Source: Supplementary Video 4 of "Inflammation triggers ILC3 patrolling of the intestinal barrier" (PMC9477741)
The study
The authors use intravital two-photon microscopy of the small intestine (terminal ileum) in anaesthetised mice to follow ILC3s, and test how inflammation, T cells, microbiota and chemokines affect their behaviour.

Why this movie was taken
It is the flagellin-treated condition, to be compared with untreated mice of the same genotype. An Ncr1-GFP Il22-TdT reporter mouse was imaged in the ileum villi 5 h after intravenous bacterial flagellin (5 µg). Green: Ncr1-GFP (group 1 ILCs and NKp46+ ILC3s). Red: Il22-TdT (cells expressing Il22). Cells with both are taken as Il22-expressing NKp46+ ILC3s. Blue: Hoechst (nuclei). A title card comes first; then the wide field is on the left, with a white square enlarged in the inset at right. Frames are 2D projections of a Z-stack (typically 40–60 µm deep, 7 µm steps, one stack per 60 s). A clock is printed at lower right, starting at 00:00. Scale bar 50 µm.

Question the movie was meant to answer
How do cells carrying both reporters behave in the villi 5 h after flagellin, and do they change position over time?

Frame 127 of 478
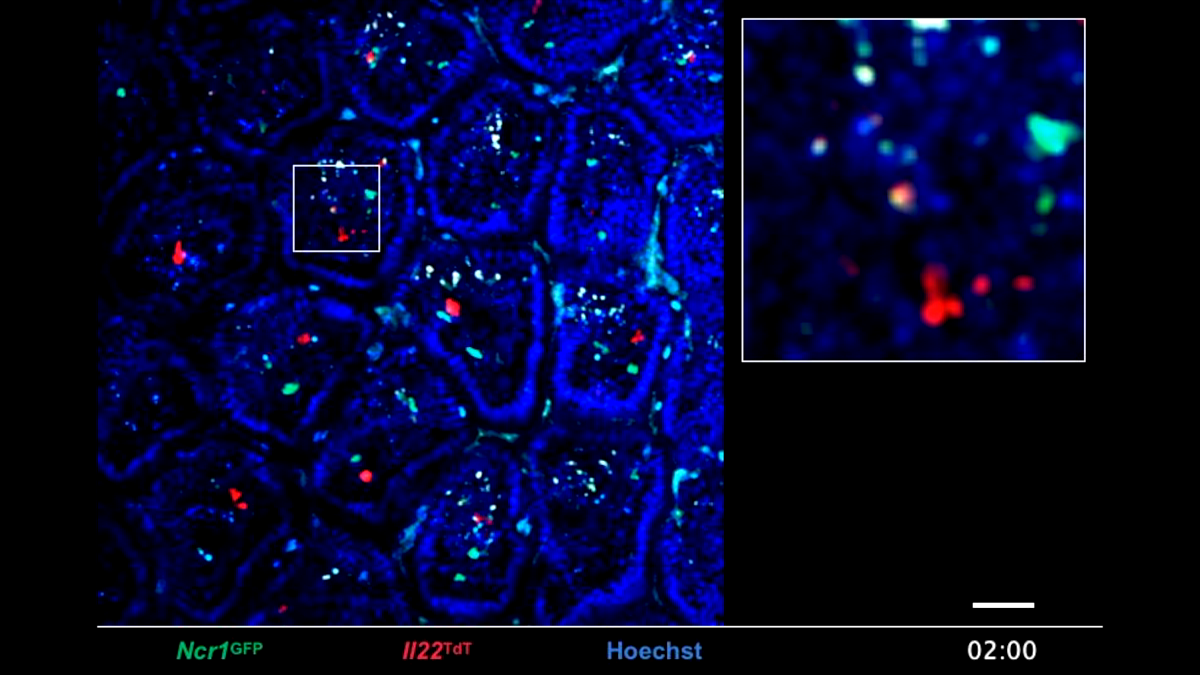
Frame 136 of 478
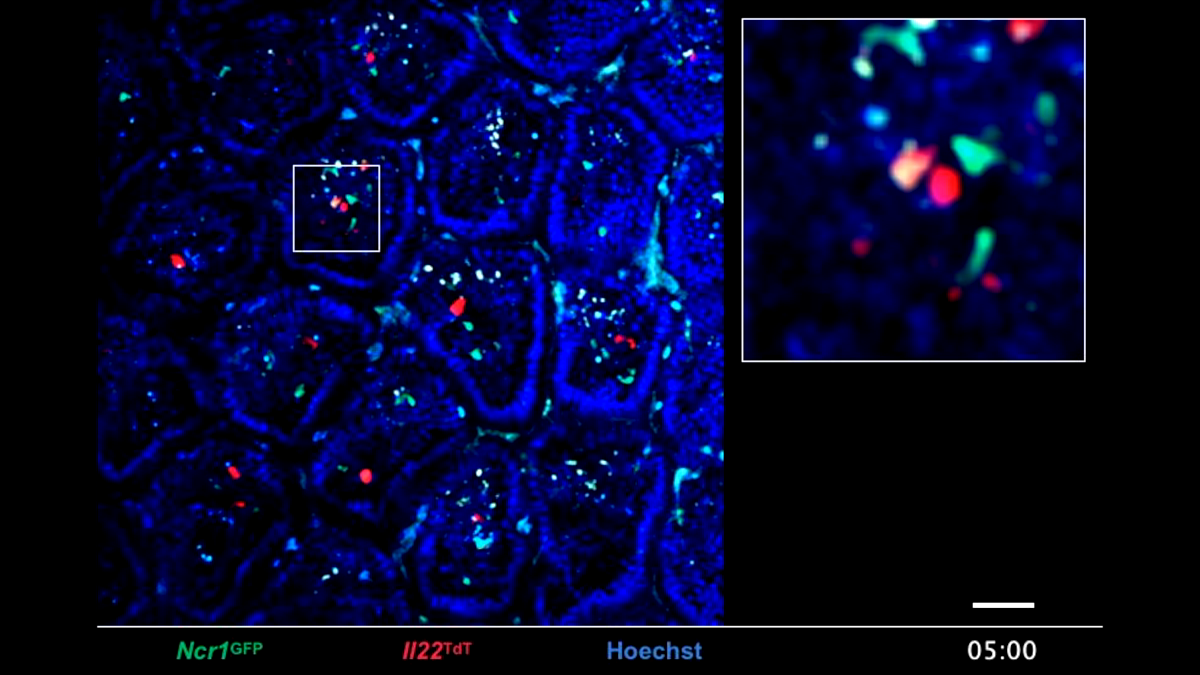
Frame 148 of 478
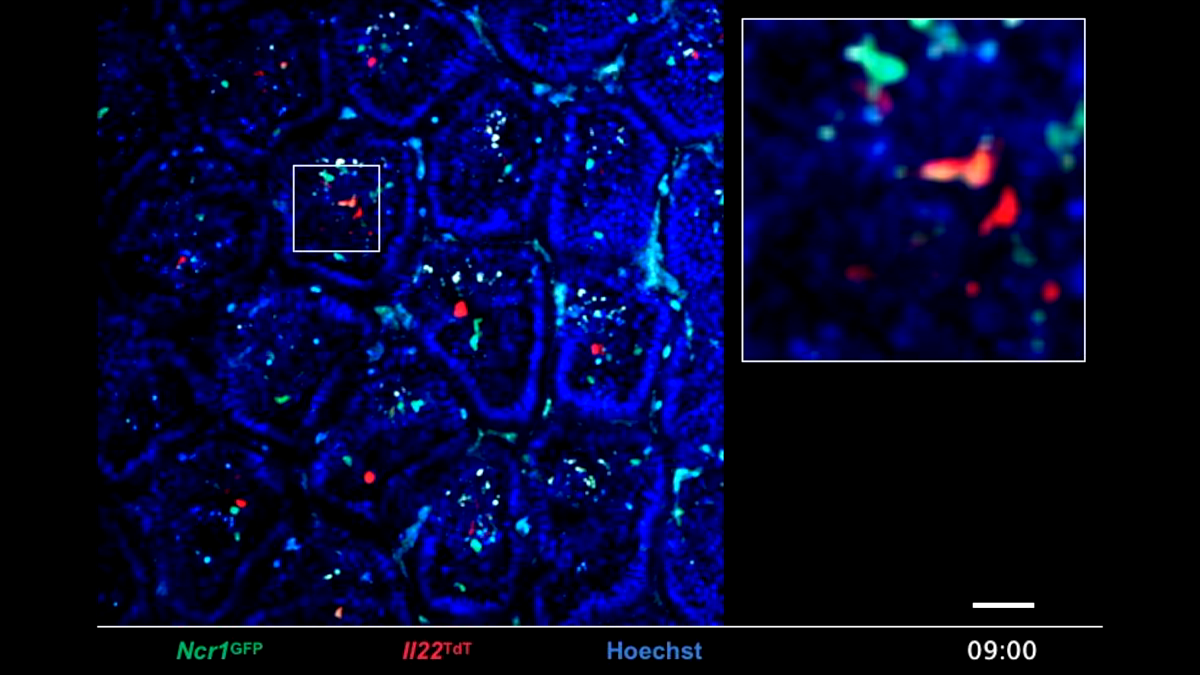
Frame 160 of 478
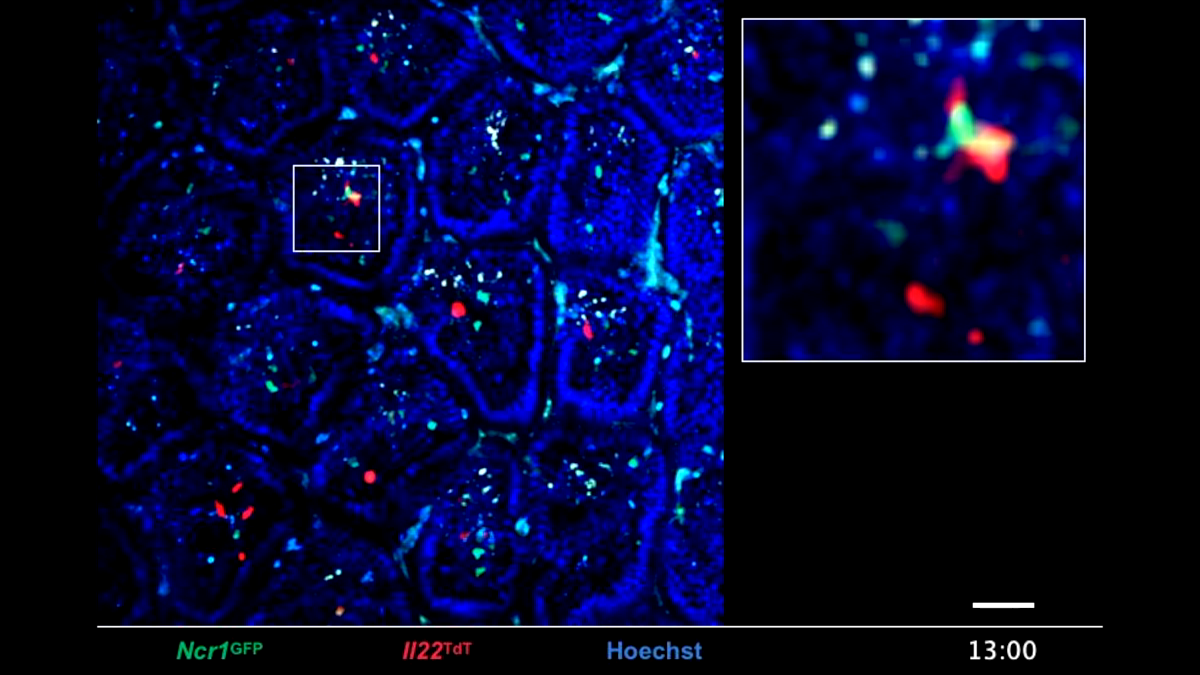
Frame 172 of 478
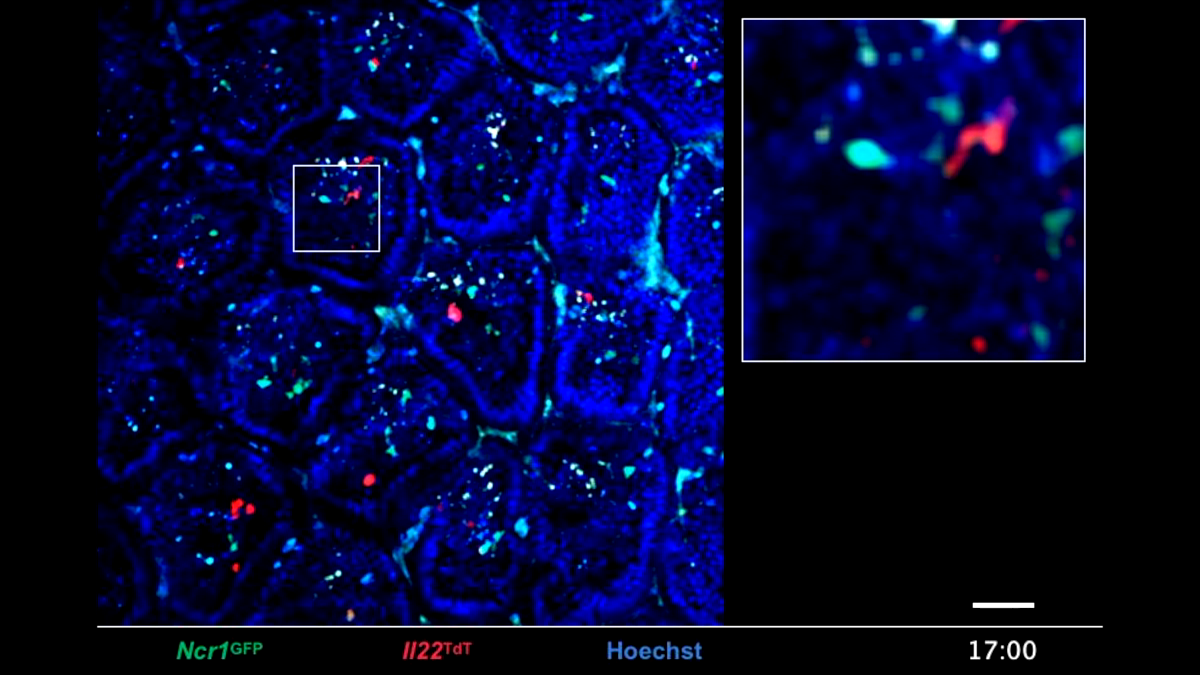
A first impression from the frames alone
The patrolling cell loops back through its own earlier position. Rough positions read from the inset (my estimates from the contact sheets) show the cell leaving its minute 2-5 site, reaching its farthest point on one side around minutes 13-16, and passing back within about 3 µm of the minute 2-5 site at minutes 21-22. It then goes to the opposite side of the core (minutes 24-36) and swings round to end within roughly 10 µm of its minute-9 position. The notes describe steps and pauses but not this revisiting. Revisiting could mean that the cell scans a small territory along fixed stromal or capillary tracks. A random walk in a confined space could give the same path, and cell identity before minute 22 is less secure.

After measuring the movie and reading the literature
Gut immune cell doubles back within one villus
One IL-22 reporter-positive immune cell in an inflamed mouse gut villus passes back close to a place it visited earlier, but the authors already plot what appears to be this cell's path and count looping cells, and it returned no more often than simulated random wandering with the same steps.

Two tests that the idea of track reuse needs, 3D tracks and labelled stroma or vessels, cannot be run on the released movie. The one that could be run, comparison with random walks, came out against it. All of this concerns one cell in this movie and one in another.

After flagellin, NKp46+ ILC3s that express Il22 move about in the villus core. The first reader noticed that the enlarged cell seems to come back through a place it had already visited, and wondered whether it patrols a small territory along fixed tracks.

The return is there, in 1 of 1 cell tracked (minutes 2-59). It reached 21.5 µm from its start by minute 17, was back within 3.7-5.2 µm of its minute 2-5 site at minutes 21-22, moved left, swung below, and finished 9.3 µm from its minute-9 position. Villus drift was about 1 µm. Identity is not watertight: a red-only cell overlaps it at minutes 12-14, green nearly disappears at minute 17, and a green cell touches it at minutes 18-20. The projection hides depth.

The proposed meaning is not supported. Simulated walks with the cell's own steps and turns made at least as many returns in 61-92% of runs. With pauses preserved, it overlapped its earlier path for 4.2 minutes, against null medians of 7.1-15.1; a made-up retracing cell scored 25.5. The short return leg does run 0.3-4.4 µm from the outbound leg, but the later half has no overlap with itself. One result cuts against a simple confined walk too: at 5 µm, confined walks of 20-30 µm radius overlapped more than the cell in 95-98% of runs, and were more compact. An unconfined walk fits best, so confinement is not shown.

In the other flagellin movie (Video 7), 1 cell came back within 0.8 µm after a 23 µm excursion; no null was run for it. The highlighted steady-state cell in Video 3 barely moved before it was lost.

The source paper already has the observation. Fig. 2d appears to show this very cell and draws its out-and-back path (matched by eye). Fig. 2g puts Loop tracks at about 13% without and 12% with flagellin, with examples in Extended Data Fig. 2g. The text read does not discuss revisiting, and searches of titles and abstracts found no such claim for ILC3s. Extended Data Fig. 6b was not opened.

Verdict: a real path, already plotted, and no more repetitive than chance wandering. Its cause is untested.

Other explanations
1. Fixed stromal or capillary tracks, or a defended small territory (about 8%). For: minutes 17-21 run back within 0.3-4.4 µm of the outbound leg. Against: total overlap is below the null median in every version run; the later path does not reuse the earlier one. Needed test, not possible here: labelled stroma and vessels.
2. Two cells joined into one track at minutes 12-19 or 23-24 (about 10% for at least one swap; overlaps the others). For: overlap with red-only and green cells, loss of green at minute 17. Against: a single bright red object continues through minutes 16-22 at this site, and Fig. 2d marks one cell at 8, 18, 26 and 37 min.
3. Systematic search that avoids recently visited ground (about 7%). For: overlap at 5 µm falls in the low tail of the confined nulls. Against: it is unremarkable against the unconfined walk (P 0.79).
4. Tissue drift or breathing motion (<2%). Registration shows about 1 µm.
5. Passage at a different depth, so no true revisit. Cannot be excluded.
6. Replay of the movie producing a false return (excluded). The replay starts at frame 300, after the last frame used.

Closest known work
PMC9477741 (source, opened): nearest known; apparently the same cell and path, plus a Loop class. What is left: the comparison of one track's revisits with random walks, which is negative. PMC4334969 (opened by word search only, no matching passage; abstract seen): CD8 T cell walk statistics in uninflamed lymph node; similar question, different cell and tissue. PMC4865483 (abstract only): lymph-node T cell migration and its control by fibroblastic reticular cells; not villi or ILC3s. PMC9018819 (abstract only): intestinal fibroblastic reticular cell niches for ILCs; the part seen concerns homeostasis, not migration tracks.

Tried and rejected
Drift as the cause: rejected by registration of the villus patch and whole field. Replay as the cause: rejected. Excess revisiting: tested with step shuffling, unconfined and confined persistent walks, and a version keeping the pauses; no excess under any, and a deficit against tight confinement at 5 µm. A synthetic retracing track served as positive control. Word search of PMC4334969 for revisit and return terms: no matches. Not done: tracks of other cells in Video 4; a null for the Video 7 cell, which was tracked with hand anchors; 3D tracking and labelled stroma (not possible).

